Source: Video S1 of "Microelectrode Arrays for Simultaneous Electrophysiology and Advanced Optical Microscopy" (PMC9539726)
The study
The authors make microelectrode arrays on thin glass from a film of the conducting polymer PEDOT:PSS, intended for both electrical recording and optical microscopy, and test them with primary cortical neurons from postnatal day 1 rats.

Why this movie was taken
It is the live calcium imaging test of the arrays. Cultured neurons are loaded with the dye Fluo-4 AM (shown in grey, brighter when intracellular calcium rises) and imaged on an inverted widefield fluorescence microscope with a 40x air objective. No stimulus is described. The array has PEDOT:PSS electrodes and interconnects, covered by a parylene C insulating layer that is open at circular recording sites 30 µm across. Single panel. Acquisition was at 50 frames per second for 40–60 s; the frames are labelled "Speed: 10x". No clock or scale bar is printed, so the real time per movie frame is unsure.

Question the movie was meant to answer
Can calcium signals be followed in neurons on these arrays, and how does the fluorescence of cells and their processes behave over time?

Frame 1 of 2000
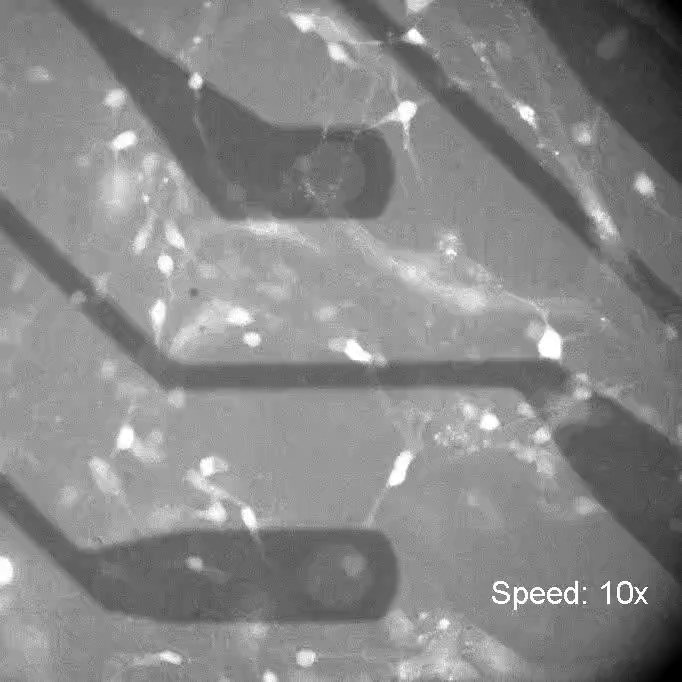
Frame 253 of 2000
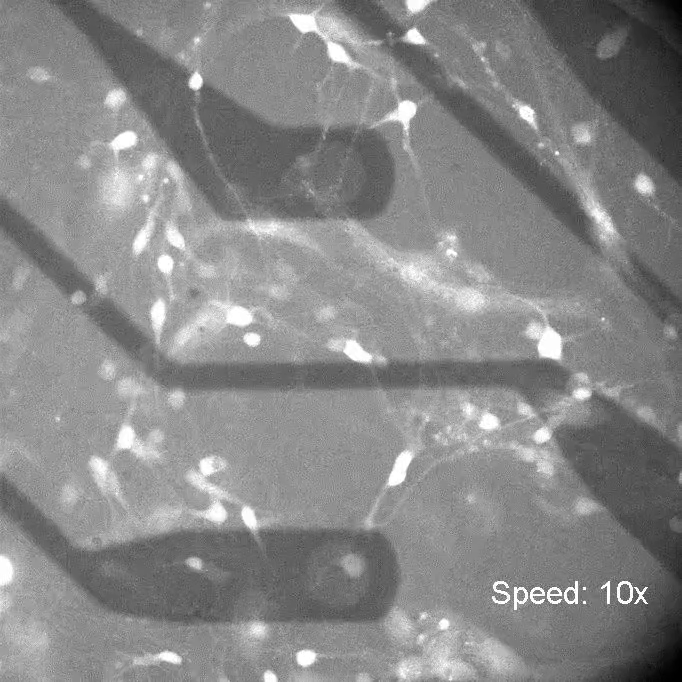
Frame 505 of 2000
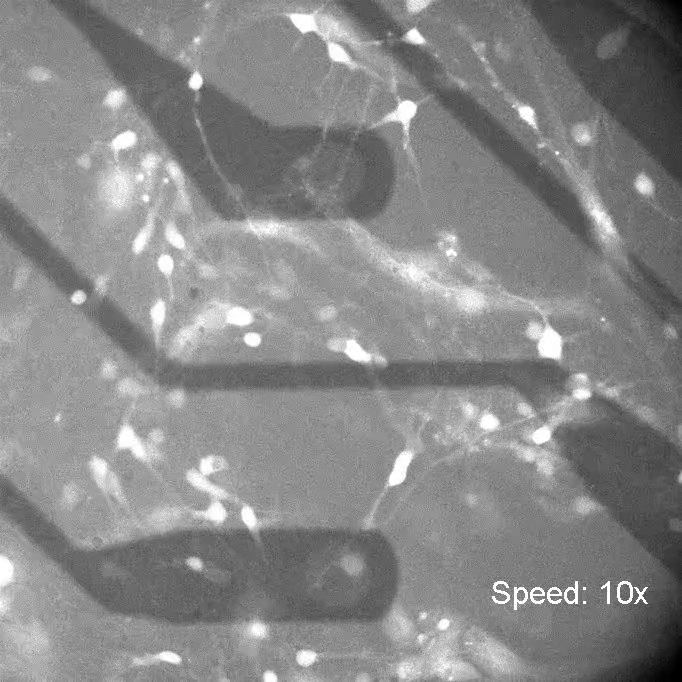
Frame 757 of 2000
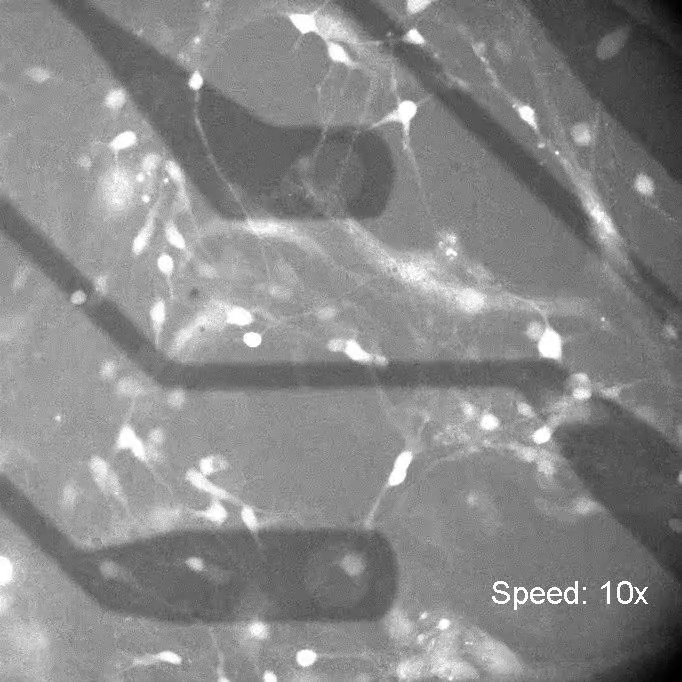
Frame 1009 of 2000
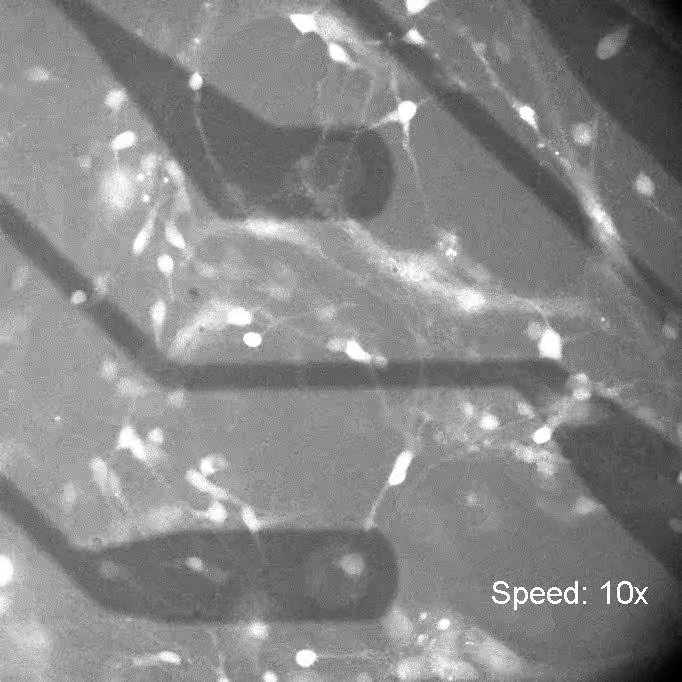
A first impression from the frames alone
Flat cells across the field brighten progressively, at different times, while nobody stimulates them. The frames show the central strand and its rounded centre becoming much brighter between frame 1 and about 1000. The strand beyond the upper electrode rises at about 1050–1250, the bend cell climbs throughout, and pale cells below the upper electrode rise after about 1490. Staggered onsets in separate places argue against one smooth focus drift, and fixed bright dots on the soma next to the central strand stay sharp throughout. Bleaching would cause the opposite sign. Inference: glial calcium may build up over the recording, in response to repeated neuronal bursts, to sustained blue excitation, or to dye still being de-esterified. If illumination is the cause, it would matter for any long optical recording on these arrays.

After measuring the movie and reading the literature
Three local glows, not a proven field-wide rise
In an unstimulated nerve-cell culture, three flat, glia-like places brighten at their own moments, but a general build-up in flat cells cannot be claimed because every frame was rescaled to nearly constant brightness.

What cannot be tested comes first. There are no raw counts, no dark or low-light control, no calcium-insensitive dye, no tetrodotoxin, no glial marker and no second movie. Cause and cell type are inference.

The culture holds compact neurons among flat, pale cells and strands that look glial. The first reader saw the flat cells brighten progressively. The neuron in Figure 4b supplies a clock: its spikes in the movie and in the figure match at 20 ms per frame, so the recording lasts 40 s.

Brightness here is relative. All 500 kept frames have nearly the same mean and histogram while backgrounds drift in opposite directions and noise grows until about frame 880. This looks like frame-by-frame bleach correction, probably histogram matching, which miscorrects when the signal distribution changes. A cell that merely fades less than its surroundings would brighten on screen.

I compared 16 chosen regions with other pixels of equal starting grey level. My first control contained mostly neurons for the brightest regions. With compact cells removed, 1 of 16 regions exceeds the 97.5th percentile before frame 900 and 7 of 16 after it. Nine do not, including both pale cells and all three patches below the lower electrode. The regions were chosen because they looked bright, and two of the seven have few matched pixels, so some slow rises may be real but their size and cause stay open.

Three events are firmer: the top-left strand (frames 1050-1250), a patch at x240 y270 (1170 and 1480) and the process of the upper strand (1880-1930). An unsupervised search recovers all three, with rises of 16-31 grey levels against a spread of 1.5. The last shows a front moving about 30 um/s over four points. Blur or sharpening explains little of two of them; the top-left strand looks like simple brightening of its own shape.

The same search narrows the story. It finds 10 diffuse rises and 7 diffuse falls, and the rises split 5 and 5 around frame 1000. Neither general build-up nor late recruitment is shown. Thirteen of 16 regions do not step with the Figure 4b neuron's firing; the three that do are the patches below the lower electrode, beside a burst-firing cell, and are better read as neuronal light.

Slight axial drift remains possible because some puncta widen.

My reading: three spontaneous, calcium-like events in glia-like places, on a climb that is largely relative. Similar slow transients are known in astrocytes with this dye, and also occur in neurons, so slowness does not identify the cell. The paper plots one neuron only and does not discuss these events.

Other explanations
Focus drift: about 20% as a main contributor to slow climbs, under 10% for the process and patch events. For: some puncta widen, fine contrast of upper mesh falls while the central strand gains, blur terms add up to 0.19 of variance. Against: edges and other puncta stable, local onsets. 
Neuronal bursts raising glial calcium: about 5%. 13 of 16 regions show no step at the five firing times; the 3 that do lie beside a bright burst-firing cell and are more simply neuronal or scattered light (that last step is inference). Only one neuron's times were used, and delayed accumulation was not tested. 
Light-induced calcium: about 5%; no dark control, and the search shows no late clustering (5 before, 5 after frame 1000). 
Continuing dye uptake or de-esterification: about 15% as contributor to slow climbs; loading medium was mostly replaced only at the end of imaging. It would not give steps.

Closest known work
Nearest: PMC387267 (Hirase 2004, passages opened). Same: Fluo-4 AM, rat cortex, spontaneous slow rises in single glia (mean spike width about 25 s, plateaus longer), with similar events stated as known in cultured astrocytes. Differs: in vivo two-photon, astrocytes identified. Left as new: only that 3 such-looking events can be seen in this published movie on a PEDOT:PSS array. 
PMC3893197 (passages opened): spontaneous slow calcium transients in striatal neurons AND astrocytes, persisting without action potentials; slices, Fura-2. It also shows that slowness does not identify glia. 
PMC11727817 (passages opened): Fluo-4 AM preferentially loads glia, slow spontaneous waves; slices. 
PMC7871415 (passages opened): histogram-matching bleach correction forces constant mean and miscorrects when the signal distribution changes. 
PMC6351728 (passages opened): calcium imaging of neuron-astrocyte cultures on arrays; no equivalent slow-rise measurement in what was read. 
PMC6946540 (abstract opening only): blue light alters gene expression in rat cortical culture.

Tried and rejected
Late clustering of events (an earlier impression from hand-picked regions): not borne out, 5 versus 5. General excess of diffuse rises over falls: not shown, 10 versus 7. All-pixel level matching as proof that early climbs are ordinary: weakened because the matched pixels were mostly neurons. Burst-locking of flat cells: absent in 13 of 16; the same test does detect stepping in the 3 patches below the lower electrode, so it is able to find a case. Lateral drift (under 0.2 px). Duplicate kept frames: none. Bleaching 'would give the opposite sign': rejected because frames are normalised. Dark-dot fits failed and were not used. Four searches for light-evoked calcium in opsin-free astrocytes found no direct match.

